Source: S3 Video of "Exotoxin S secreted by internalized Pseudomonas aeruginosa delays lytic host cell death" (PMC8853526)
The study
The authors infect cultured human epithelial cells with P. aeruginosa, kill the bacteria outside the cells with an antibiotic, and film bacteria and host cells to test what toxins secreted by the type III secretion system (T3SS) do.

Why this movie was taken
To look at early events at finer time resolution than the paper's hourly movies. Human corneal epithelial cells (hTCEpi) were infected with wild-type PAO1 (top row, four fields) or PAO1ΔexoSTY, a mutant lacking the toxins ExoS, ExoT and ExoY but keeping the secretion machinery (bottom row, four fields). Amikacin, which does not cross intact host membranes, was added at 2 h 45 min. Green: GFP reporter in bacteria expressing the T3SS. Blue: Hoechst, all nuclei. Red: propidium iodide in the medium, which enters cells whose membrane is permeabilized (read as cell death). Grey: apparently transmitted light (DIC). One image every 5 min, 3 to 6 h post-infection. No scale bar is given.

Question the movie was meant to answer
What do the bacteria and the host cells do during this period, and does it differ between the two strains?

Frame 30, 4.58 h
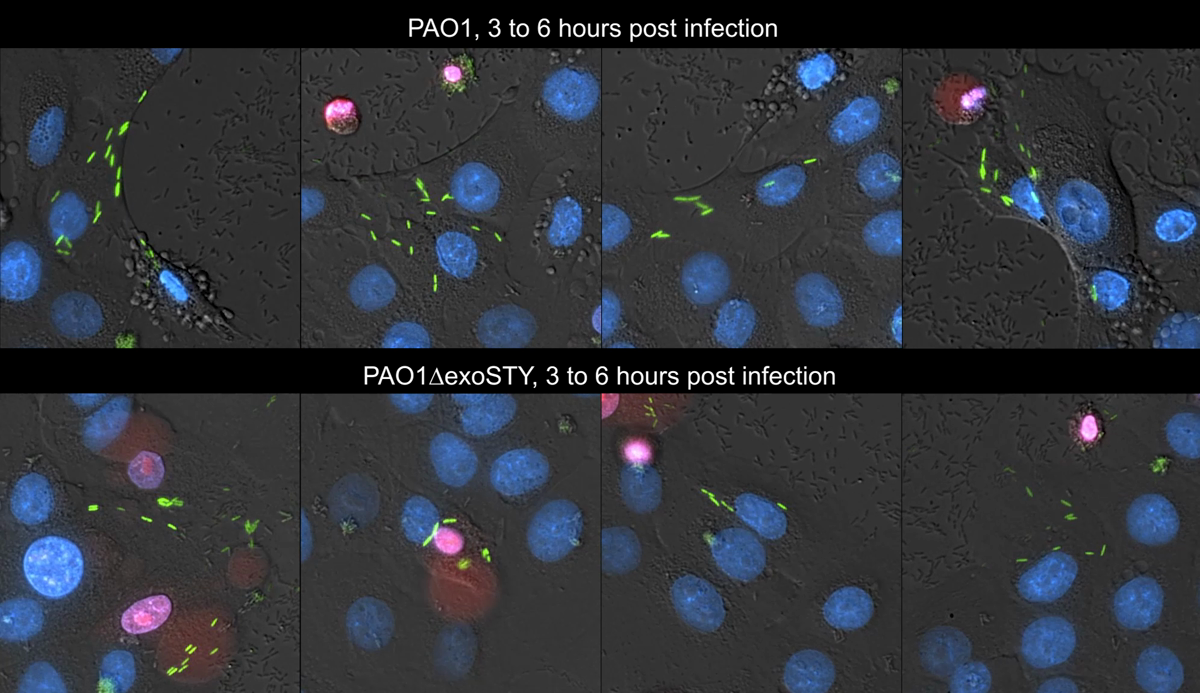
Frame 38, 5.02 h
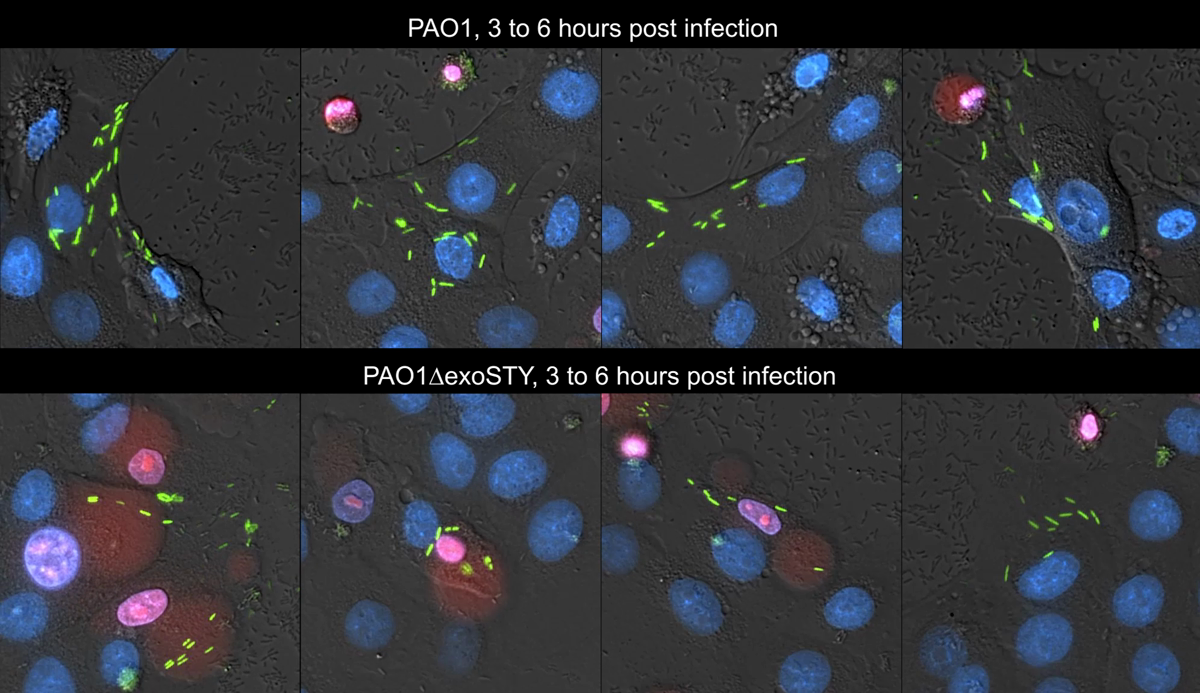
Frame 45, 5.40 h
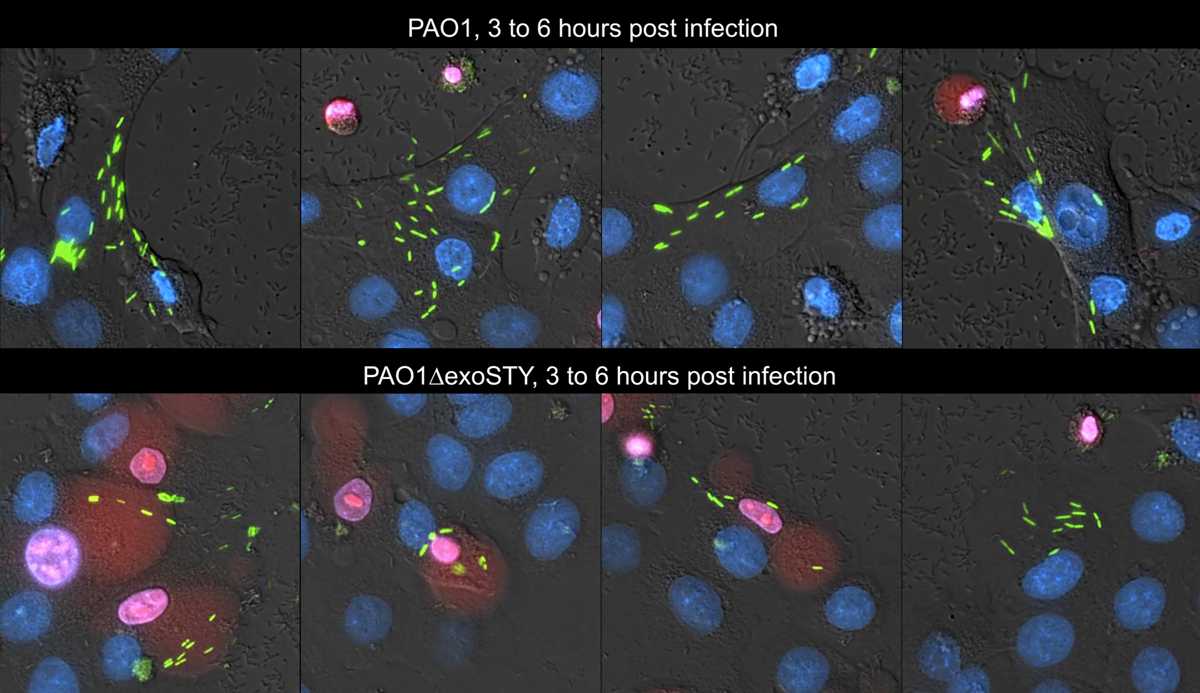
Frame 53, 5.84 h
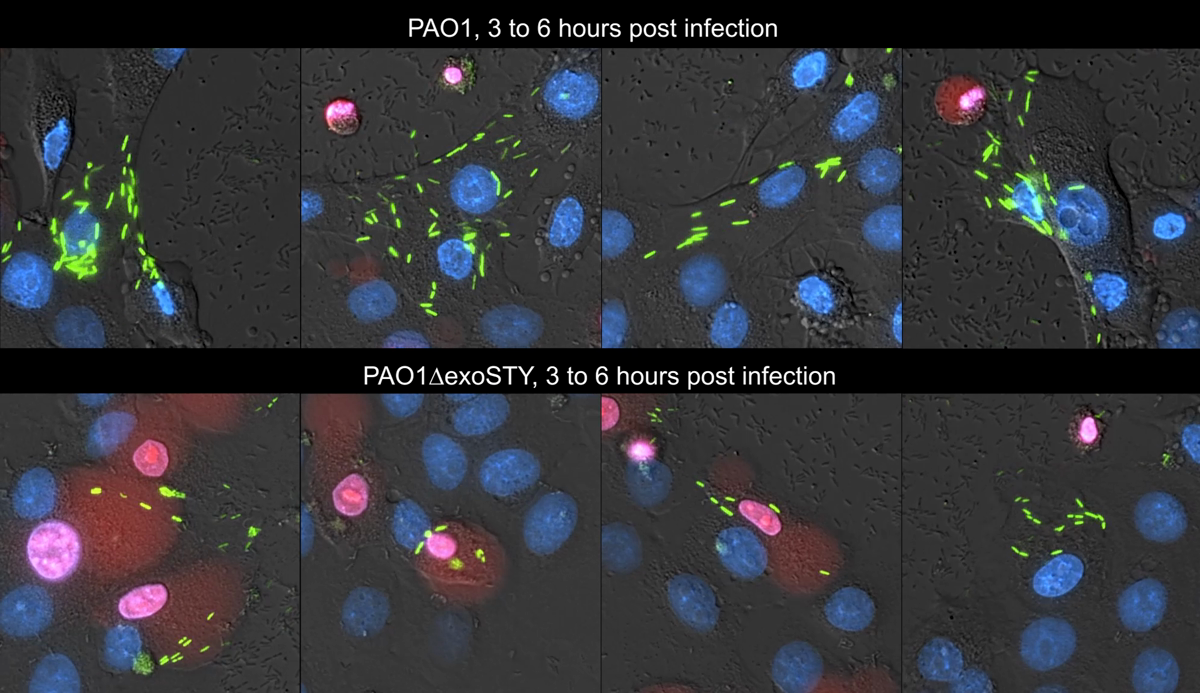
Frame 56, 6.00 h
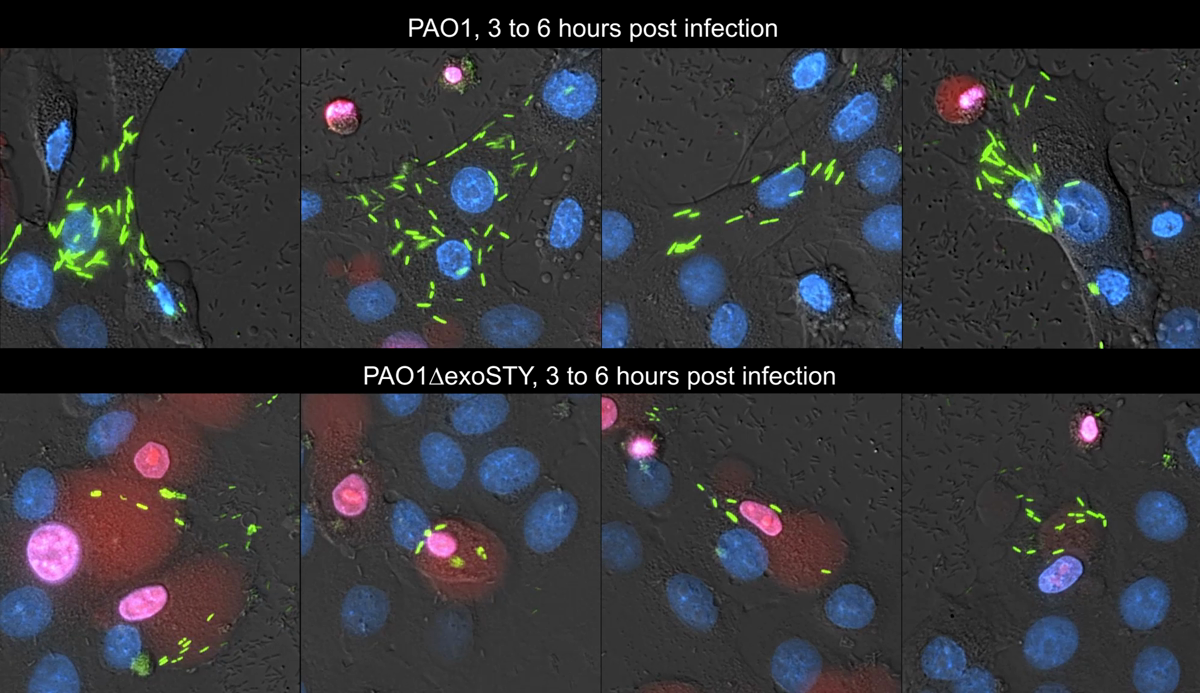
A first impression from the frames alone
In the PAO1 fields the heavily infected cells stay sealed while cells without visible T3SS-on rods leak. Seen: cells with tens of GFP rods keep propidium-negative nuclei to 6.00 h, whereas the PAO1-exposed cells that leak (edge nucleus from about 4.5 h, another edge nucleus from about 5.7 h) show no clear GFP rods. Inference: bacterial load does not predict lysis here. Protection may act in cis, only in cells receiving toxin from their own bacteria, while others respond to T3SS-off bacteria, LPS or injury signals. Edge cells are only partly visible and few, so this is a lead rather than a result.

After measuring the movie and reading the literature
Early leaking cells lack bright toxin-system-active bacteria
In this movie about 8 of 8 eye-surface cells full of glowing toxin-secreting bacteria stay sealed to six hours while about 5 of 23 others leak, a difference small enough to be chance, and both halves already fit published results.

Wild-type P. aeruginosa that reaches the cytosol switches on its type III secretion system (T3SS) and, through ExoS, delays host lysis. The reader saw heavily occupied cells stay sealed to 6 h while cells without glowing rods leak, and proposed that toxin protects only the cell that receives it.

The decisive count is weak: 0 of 8 occupied cells leak against about 5 of 23 others, p=0.29. The picture itself is partly there. Occupied nuclei show no propidium signal, and about five other cells leak, one in field 4 as early as about 3.2-3.5 h and one inside field 2 rather than at its edge. But at least two leaking cells are not clearly free of bacteria: one has a weakly green clump and dark rods at its blebs, another is covered by or filled with dark rods.

I tracked nuclei in the hourly movies S4 and S5 and compared wild-type cells by reporter area at a landmark time with later propidium entry. Reporter-dark cells do die, 25/254 between 5 and 8 h, much like 5/66 in the T3SS-null ΔexsA panel. With nuclei near borders and labels removed, the early window holds too few positive cells to judge (5-8 h: 0/4 vs 18/185). Afterwards positive cells die more: 5/9 vs 28/174 by 10 h, and 9/13 vs 34/153 from 7 to 12 h. The 6-10 h excess is weaker without the rhamnose panels (2/4 vs 7/71) and at a stricter threshold (2/4 vs 31/179). An apparent early excess that I first measured disappeared with this filter. So the contrast belongs to a short window; later, occupancy is a risk.

The source paper says wild-type-invaded cells stayed alive in this movie, plots propidium and reporter area for each nucleus in Fig 5E, shows a few invaded cells dying at 4-6 h, and draws both arms in Fig 11A: ExoS restraining lysis, and vacuolar T3SS-null bacteria causing it in some cell types. The same group later showed that T3SS-null bacteria kill corneal cells, partly through caspase-4, inferred that ExoS cannot counter this, and found no soluble killing factor.

Seen: sealed occupied cells and a few leaking dark ones. Untested: whether T3SS-off bacteria inside caused those leaks, and whether toxin acts only in its own cell. The finding is ordinary, and the interpretation is not supported by these movies. A constitutive bacterial label in a mixed infection would decide it.

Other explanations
A. Toxin protects only the cell holding the bacteria, shown by this contrast (about 8%). For: 8/8 occupied cells intact beside leaking cells. Against: p=0.29; not reproduced; toxin delivery unmeasured. The related inference that ExoS does not counter death from T3SS-negative bacteria is published.
B. Chance and field choice alone suffice for the contrast (about 50%, overlaps the main explanation). For: 0/8 vs ~5/23; most leaking cells are cut by the frame; fields look like close crops round occupied cells (inference). Against: Methods say fields were chosen by DIC without viewing GFP, though the crops shown may still be selected.
C. Survivor bias (likely contributes): amikacin enters once a cell leaks, so only sealed cells gather tens of rods. My landmark analysis reduces this but does not remove it.
D. Soluble bystander factor (about 5%): sterile supernatant did not raise death.
E. Death without bacteria (under 5%): about 1-3% PI in no-bacteria wells.
F. Damage from outside T3SS-on bacteria before amikacin (about 15%): the green clump on the field 2 edge cell fits; unresolved.

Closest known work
NEAREST: PMC10597407 (opened, passages). Same cells and strains: T3SS-null ΔexsA bacteria kill invaded corneal cells at a mean time similar to wild type, caspase-4 contributes, the authors infer ExoS 'cannot compensate for cell death in response to T3SS-negative bacteria', mention bystander deaths and test a soluble factor. Left over: comparing GFP-on and GFP-off cells inside one wild-type well, which this movie cannot settle.
PMC9765609 (opened, passages): wild-type infections contain T3SS-negative vacuolar bacteria, and ΔexsA vacuolar bacteria drive host death. Differs: no such per-cell comparison in the passages read.
PMC5930308 (opened, passages): T3SS bistability and internalization; not about lysis.
PMC5413073 (opened, passages): Salmonella SopB from cytosolic bacteria prolongs infected-cell life; different pathogen.
PMC8853526: source, opened.

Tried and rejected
My own earlier suggestion that GFP-positive cells already die more at 4-6 h: withdrawn; it vanished when edge and label regions were excluded (a check vs).
GFP bleed into red: unlikely, GFP-saturated cells in S4 PAO1 keep cyan nuclei.
'Leaking cells are at field edges' as a rule: rejected, one bleb cell is inside the frame.
Unstratified pooling: checked by field-stratified permutation.
S4 ΔexoSTY landmark: uninformative, 1-2 GFP-positive cells at the landmarks.
Strips of single cells: about 2 of 10 GFP-positive deaths were border or label errors, and several 'GFP-dark' cells gained rods before death.

